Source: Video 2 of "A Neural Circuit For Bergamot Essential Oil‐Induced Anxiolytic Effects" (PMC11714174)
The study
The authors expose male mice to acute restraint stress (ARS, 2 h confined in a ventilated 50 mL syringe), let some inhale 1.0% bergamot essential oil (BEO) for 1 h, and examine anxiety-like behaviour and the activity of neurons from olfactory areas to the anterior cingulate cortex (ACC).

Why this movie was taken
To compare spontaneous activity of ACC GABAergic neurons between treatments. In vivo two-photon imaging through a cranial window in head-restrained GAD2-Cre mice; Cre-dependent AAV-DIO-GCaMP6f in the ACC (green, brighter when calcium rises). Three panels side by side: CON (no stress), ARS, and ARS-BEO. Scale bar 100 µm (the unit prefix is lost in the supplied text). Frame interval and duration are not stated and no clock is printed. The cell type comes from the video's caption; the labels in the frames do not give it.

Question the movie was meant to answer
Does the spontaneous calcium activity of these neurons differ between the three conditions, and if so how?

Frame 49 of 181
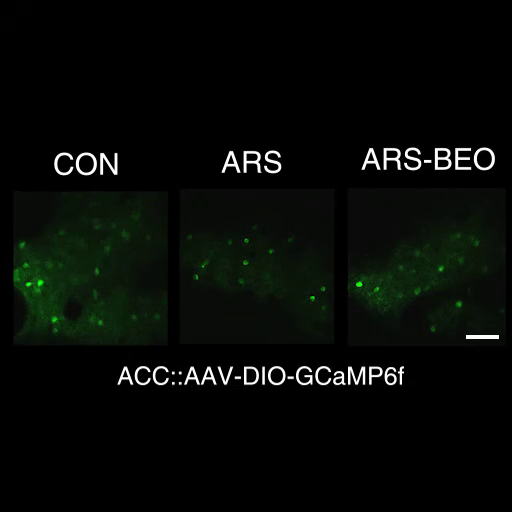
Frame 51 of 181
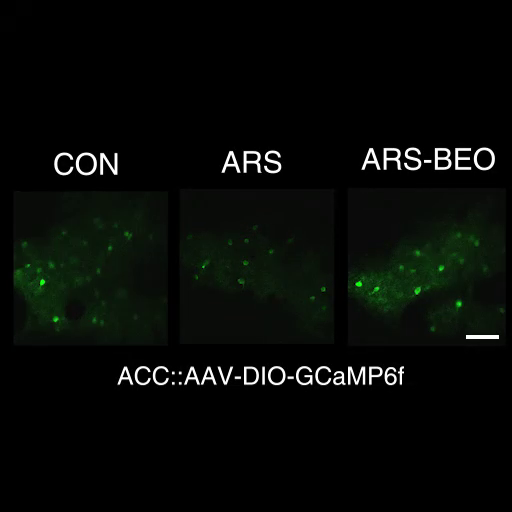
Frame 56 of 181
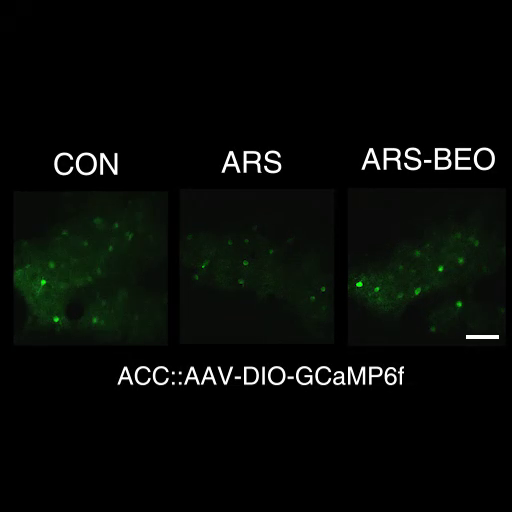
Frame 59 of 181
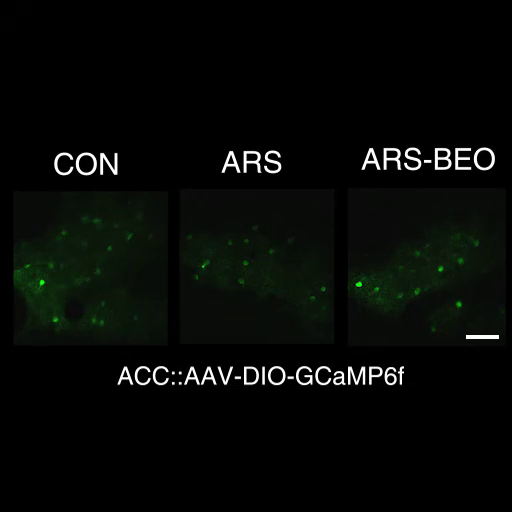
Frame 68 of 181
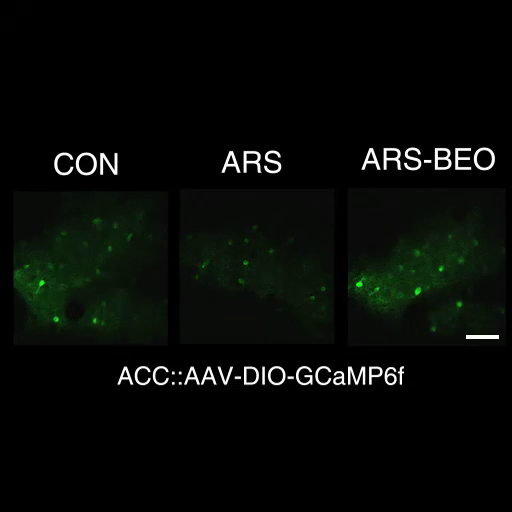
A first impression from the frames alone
A neighbour soma that a simple focus shift may not explain. Seen: a soma appears beside the bright neuron at 47 and is strong at 49, and the notes read it as a focal shift. At frame 129 the field shows nearly the same depth landmarks as frame 49: the upper-left soma is visible, the mid-right elongated cell is visible, the upper-right soma is dim and the far upper-right cell is diffuse. Yet the neighbour soma is absent at 129. Inference: if the two planes really match, the soma was in view both times but bright only once, so it may be a true somatic calcium transient riding on a displacement. The bright neuron's process differs somewhat between the two frames, so the planes are similar, not identical.

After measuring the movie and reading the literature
Blinking neighbour cell follows a tissue focus shift
In one unstressed mouse, a cell beside a bright neuron lights up in two frames most likely because the tissue moved and another depth came into view, and the later frame said to show the same depth does not match it.

A soma beside the brightest neuron of the unstressed (CON) mouse flashes in frames 47 and 49. The first reader argued that frame 129 shows the same depth without it, so the flash may be a calcium transient. The flash is real in the pixels; the depth match fails. What cannot be tested is depth itself: there is no z-stack and no red channel.

Local contrast runs 17, 48, 26, 96, 15 over frames 46-50, against a movie median of 7.6: two one-frame flashes with a dip between. At 129 the soma is faintly there, 15.5.

With distant cells as landmarks, frame 49 is the most isolated of 181 frames. Frame 129 lies 2.00 away, where adjacent frames usually differ by 0.54. Three landmarks named by the first reader do agree, which explains the impression. But a structure below the lower bright soma (30 vs 6) and a far-right cell (18 vs 5) are strong at 49 only, and an upper cell at 129 only (5 vs 38). The inference loses its premise.

The flicker is not private. Of 29 structures well away from the soma, 12 zigzag across frames 46-50, 4 with it and 8 against it; no separate five-frame window has more than 7. The lateral offset zigzags as well. Replaying those lateral shifts on a still image changes almost nothing (steps 0.03-0.11, against 1.25-2.64 seen). Cells swapping in and out in opposite directions therefore suggest that the plane bounced in depth. That last step is inference.

Several results go against a complete focus explanation. Landmarks predict only 28-32 for the soma at 49, where 96 was seen, and that error, 64, is larger than for any of the 29 distant structures (maximum 24). Predictions at 46 and 48 are too high. Frames 41 and 112 are displaced further sideways, yet the soma stays at 25 and 11. As frame 49 has no counterpart, extrapolation may be to blame, but a true transient added to the movement remains possible, at about one in seven as a substantial contributor. Displacement as main cause stands at about 0.8, for this one soma only.

All six panels of the two movies show landmark change rising with lateral displacement. The paper corrects drift with TurboReg and extracts cells with CaImAn; the passages read mention no axial correction. Fig. 5C traces cannot be tied to this cell. Axial motion mimicking activity in awake mice is documented (PMC7318612). This is best filed as a focus artefact: a caution about single-frame events.

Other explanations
1) True somatic transient riding on displacement (first reader): about 0.14 as a substantial contributor. For: the outlying residual at 49 and the weak response at larger x shifts; the soma's zigzag is the largest (z 32). Against: it flashes only twice, both amid the movie's strongest landmark zigzag, dimming between as the landmarks partly reverse. The dim frame does not exclude fast GCaMP6f decay, since the frame interval is unknown. Untested: red marker.
2) Population calcium event locked to movement or arousal: about 0.04. For: many cells change together. Against: 8 of 12 distant responders move opposite to the soma, frame by frame. No behaviour record.
3) Codec, splice or duplicate-frame artefact: about 0.02. No still frame pair in CON; the soma is compact at the same place in two non-adjacent frames. Frame 1 is codec-blurred.
4) Purely lateral motion: excluded by the simulation within rigid shifts; within-frame warping was not simulated, though row-wise shifts at 47 do differ (1.85 to -0.2 px).

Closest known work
Nearest, opened: PMC7318612 (Ryan et al. 2020). Same: axial shifts of microns in awake head-fixed mice change GCaMP6f brightness in interneurons and mimic or distort activity. Differs: V1 synaptic boutons, z measured against a reference volume. Left as new here: only one more instance, in an ACC soma, without measured z. 
PMC9518861 (opened): motion causes fluctuations even in activity-independent GFP/RFP in worms. 
PMC10272719 (opened): two-photon imaging of ACC layer-1 interneurons, rigid registration; different question. 
PMC6305597, PMC5559509 (abstracts only): lateral and 3D motion correction.

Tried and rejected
Depth-matched twin of 49: none. Principal component as depth axis: PC1 over all frames follows the soma (|rho| 0.57); PC2 sets 49 apart (-10.9, vs -5.9 at 129) but does not follow it (0.03). Landmark prediction of the soma: leave-one-out r2 0.43, worst residual at 49. Lateral shift alone as cause: rejected by simulation. x offset as a stand-in for depth: weak, rho 0.32. Noise: rejected, about 37 MADs. Discrimination check: cell (85,219) jumps at 77, 94, 180 with ordinary landmark steps (38th-44th percentile), but its largest jump, at 58, comes with an 86th-percentile step; cell (96,220) at 67 is at the 21st. None was proven to be a calcium event.

